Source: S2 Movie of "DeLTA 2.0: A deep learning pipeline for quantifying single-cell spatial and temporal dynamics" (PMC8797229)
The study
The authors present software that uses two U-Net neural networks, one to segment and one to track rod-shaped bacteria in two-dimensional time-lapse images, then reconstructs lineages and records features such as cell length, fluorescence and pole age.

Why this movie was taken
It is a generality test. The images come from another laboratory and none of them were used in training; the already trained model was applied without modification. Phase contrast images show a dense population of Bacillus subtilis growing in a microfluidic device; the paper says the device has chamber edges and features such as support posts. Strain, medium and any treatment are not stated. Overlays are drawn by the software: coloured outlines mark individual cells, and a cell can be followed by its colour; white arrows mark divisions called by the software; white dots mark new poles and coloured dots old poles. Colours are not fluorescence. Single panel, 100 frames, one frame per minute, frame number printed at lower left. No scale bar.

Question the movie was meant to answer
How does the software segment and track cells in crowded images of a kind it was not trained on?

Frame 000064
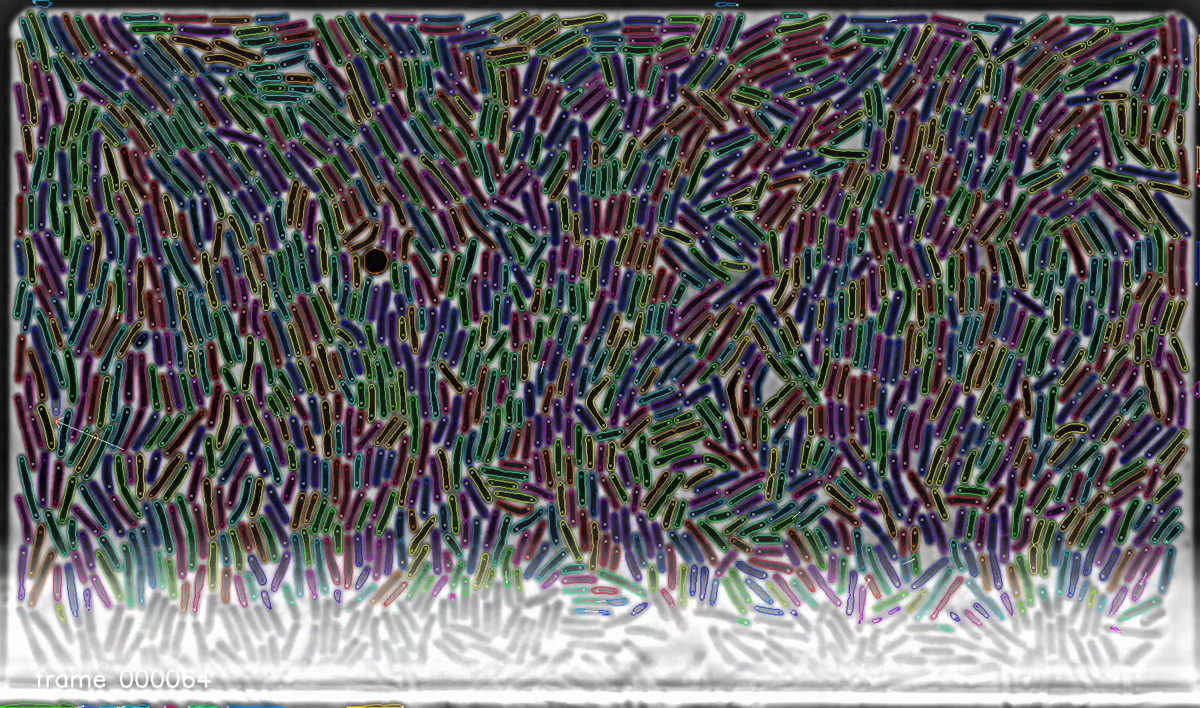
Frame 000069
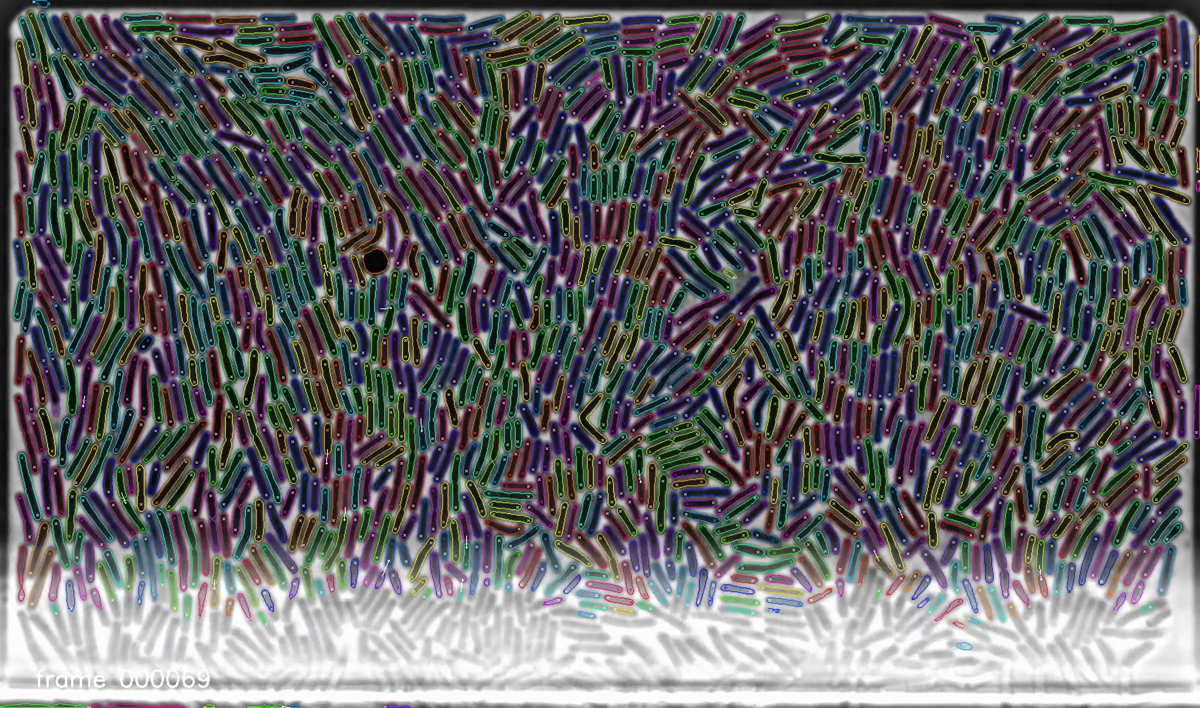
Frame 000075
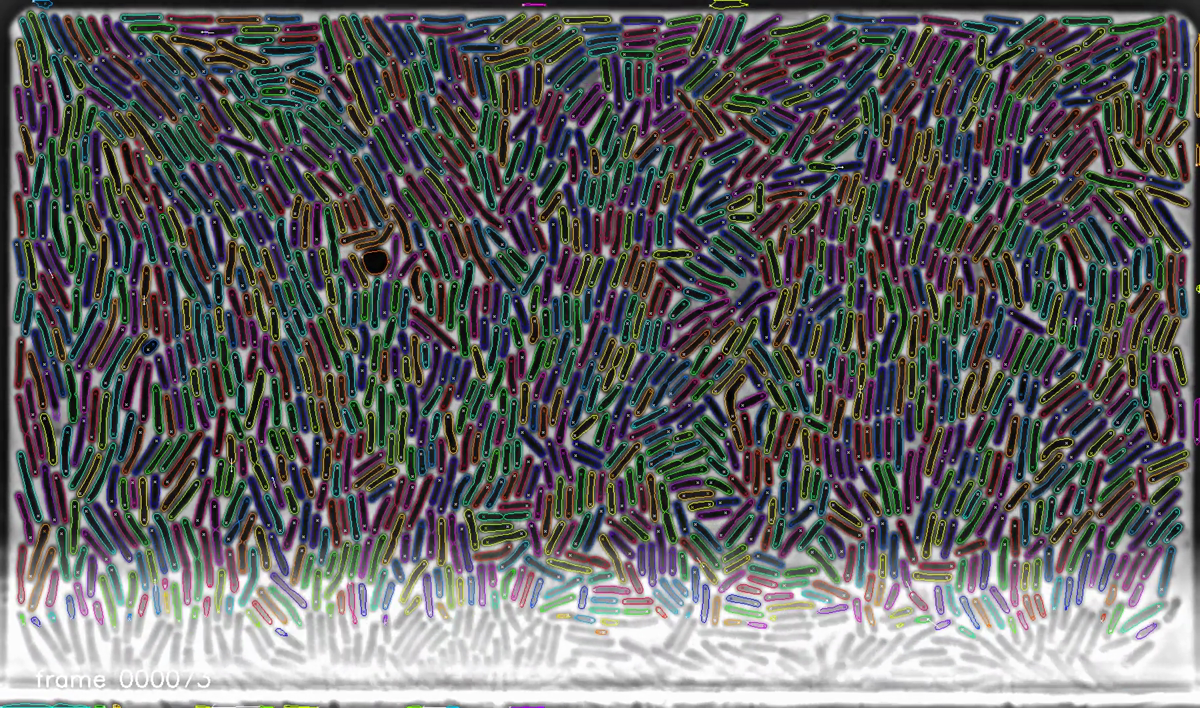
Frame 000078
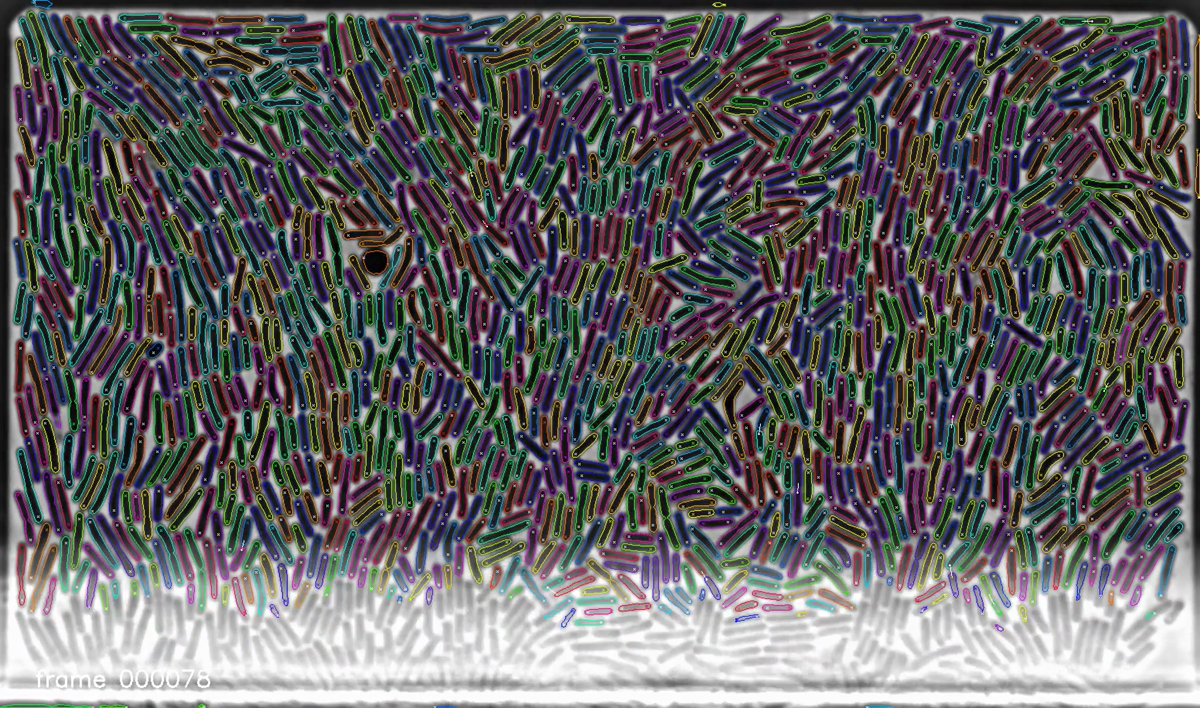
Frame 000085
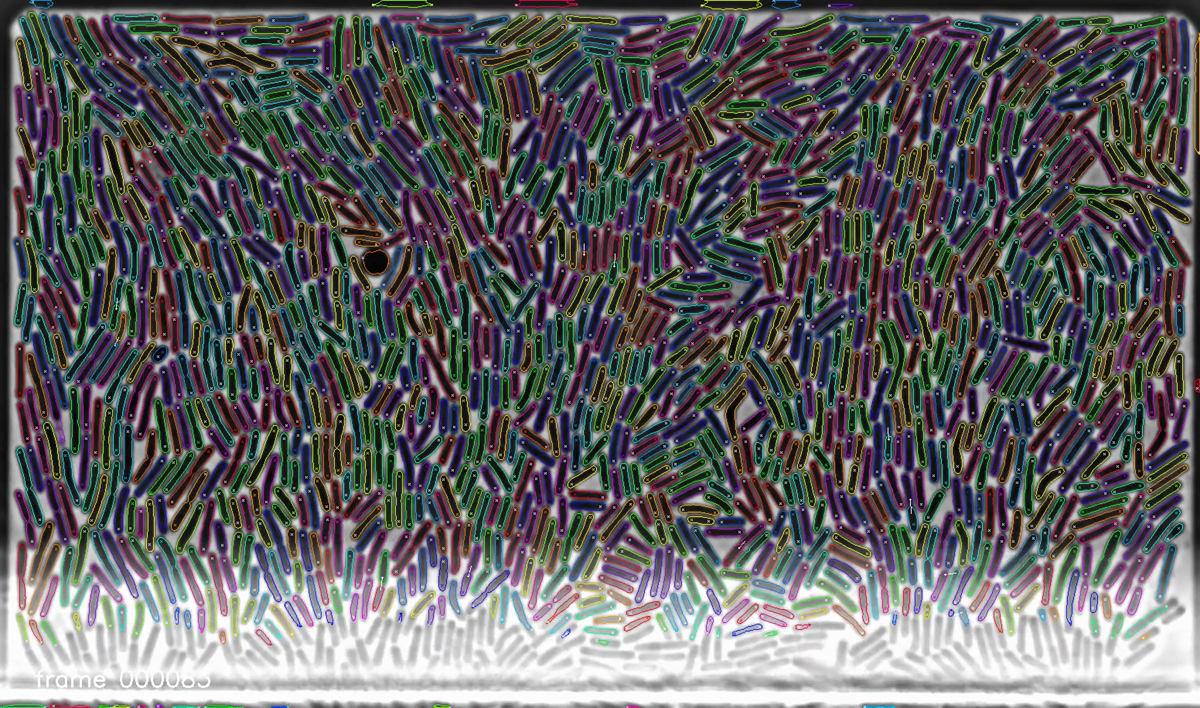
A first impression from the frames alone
A cell-free wake opens behind the post late in the movie, alongside crosswise rods on its inner face. Seen: for roughly the first 60 frames rods pack closely around the post with no lasting wake. By clock 63-64 rods lean and curve around its inner face, by about 76 a small stack lies across the flow there, and from about 77 a grey wedge-shaped pocket appears on the outlet side and is still present at 99. The post does not move, so the obstacle alone does not explain the timing. Inference: rods pointing along the flow may slip past and close behind the post, whereas crosswise rods jam on it, split the stream and leave a sheltered pocket. The post would then switch between two packing states set by cell orientation.

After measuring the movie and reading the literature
Gap beside a post appears when cell vanishes
In a packed chamber of growing bacteria, rods turn crosswise on a support post and somewhat more space stays open behind it, but the one large gap there opens only in the last two frames, when a trapped cell that had been slowly losing contrast disappears, probably by bursting.

What could not be tested comes first: there is one post in one movie, no viability stain, and no raw image without overlay.

The first reader saw rods turn crosswise on a post and a pocket open behind it from about frame 77, and proposed that orientation switches the post between two packing states.

The crosswise rods are real. Curved rods drape over the post from about frame 55 and lie flat by frames 74-80; the orientation index falls from an average of +0.52 to about -0.3.

The pocket is different from the description. It is briefly open at frames 19-22 with rods still roughly along the flow, and at 65-69 with oblique rods. Through frames 70-98 it never exceeds 118 pixels, while the grey area at 79-91 is on the inner-left side. Only at 99-100 is it large, 323 and 387 pixels. That is above all control masks of those frames, although post-free masks reached 752 earlier.

That final opening is the place of a single rod. Its darkest value rises from 28 at frame 70 to 59 by frame 97 and 92 at 98, and at 99 it is gone, leaving grey. Four of four neighbours measured stay at 19-31. A cell away from the post fades and vanishes in about five frames, leaving a similar void. Of 12 sudden-gap sites inspected, these two show clear fading. Lysis is inferred, not shown.

Orientation may still matter. Leaving out the last two frames, the outlet pocket averages 78 pixels when inner rods are crosswise and 22 when aligned, a difference absent at post-free sites; the correlation, -0.41, is stronger than at about 99 per cent of them. Against a causal reading, frame-to-frame changes do not correlate, orientation does not lead, the outlet stalled early with aligned rods and moved again late with crosswise ones, and stalls also occur without a post. One lasting transition cannot separate cause from coincidence.

Timing needs care: every ninth step shows nearly double motion, suggesting missing frames, but 98 to 99 is a normal step.

The source paper mentions posts only as something the software should ignore, and its three figures do not show this movie. The nearest paper I opened reports ghost cells from sporadic death in B. subtilis. What is left as new is one coincidence of crosswise rods, a stalled outlet and a vanishing cell at one post, so I score it low.

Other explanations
A. Orientation-controlled wake (first reader). For: item (2) above; rho -0.41 excluding the last two frames, lower than about 99% of 150 post-free sites, circular-shift p 0.01; the 65-69 pocket shuts as the index returns to +0.61; in frames 51-70 with mostly aligned rods the outlet moves fast, 3.0-3.6 px/frame, and in 81-90 it is stalled, -0.20. Against: frame-to-frame changes do not correlate (rho -0.13, p 0.21) and orientation does not lead the pocket; the 19-22 pocket; only small gaps during the longest crosswise period; the outlet stalled in 11-20 (-0.10) with aligned rods, moved again (1.78) in 91-99 with crosswise rods, and similar stalls occur without a post, for example -0.30 at x 124. As a contributor 0.5; as sufficient cause of the large final pocket 0.1.

B. Random packing void. For: voids of 300 px or more occur 1.7 per frame without a post. Against: the final one replaces exactly one rod. 0.05 for the final pocket, 0.4 for the earlier transient ones.

C. The cell left focus or slipped away. For: gradual fade. Against: neighbours stay in focus; the probable source device is 0.83 um high; no free path. 0.2.

D. Overlay or halo artefact. Against: 4 of 4 neighbours stay dark. 0.04.

E. Squeezing on the post harmed the cell. Against: 3 of 3 other measured rods at the post stay dark, and a cell is lost away from it. 0.15.

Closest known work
Nearest opened: PMC5589764 (passages), B. subtilis prophage endolysin kills a subpopulation and leaves ghost cells. Same: sporadic ghost-like loss. Differs: pads, dyes, genetics; no post.

PMC8055654 (passages): van Gestel et al., probably the same type of device, 100 x 60 x 0.83 um chambers with about 1,500 B. subtilis cells. Differs: signalling range; no posts or gaps in the passages read.

PMC8963879 (passages): velocity gradients turn growing rods. Differs: colony holes, no post.

PMC9653230 (passages): simulated growing rods in channels. Differs: no obstacle in the passages read.

PMC6180060 (abstract only): tangential alignment at a free colony edge. PMC8372035 (abstract only): drug-induced single-cell lysis.

Left as new: only one instance of crosswise rods, a stalled outlet and a vanishing cell together at one post. No paper on growing rods past a single pillar was found in ten searches, a limited search.

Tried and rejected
Post drift: stationary. Brightness change: steady. Grey colour as a sign of something special: post-free voids have similar grey, 125-182. Coarse velocity averages over 14-60 frames replaced by ten-frame bins, which show that stalling also occurs early. My first statement that the 65-69 pocket closed while rods were tilting was wrong: it is open while they are oblique and shuts when the index returns to +0.61, which favours the first reader. A chamber-wide search for newly opened dark-to-grey areas gave 244 candidates; the top eight were viewed and none is a clear fading cell; it ranked the post event 13th, so no lysis rate is claimed.

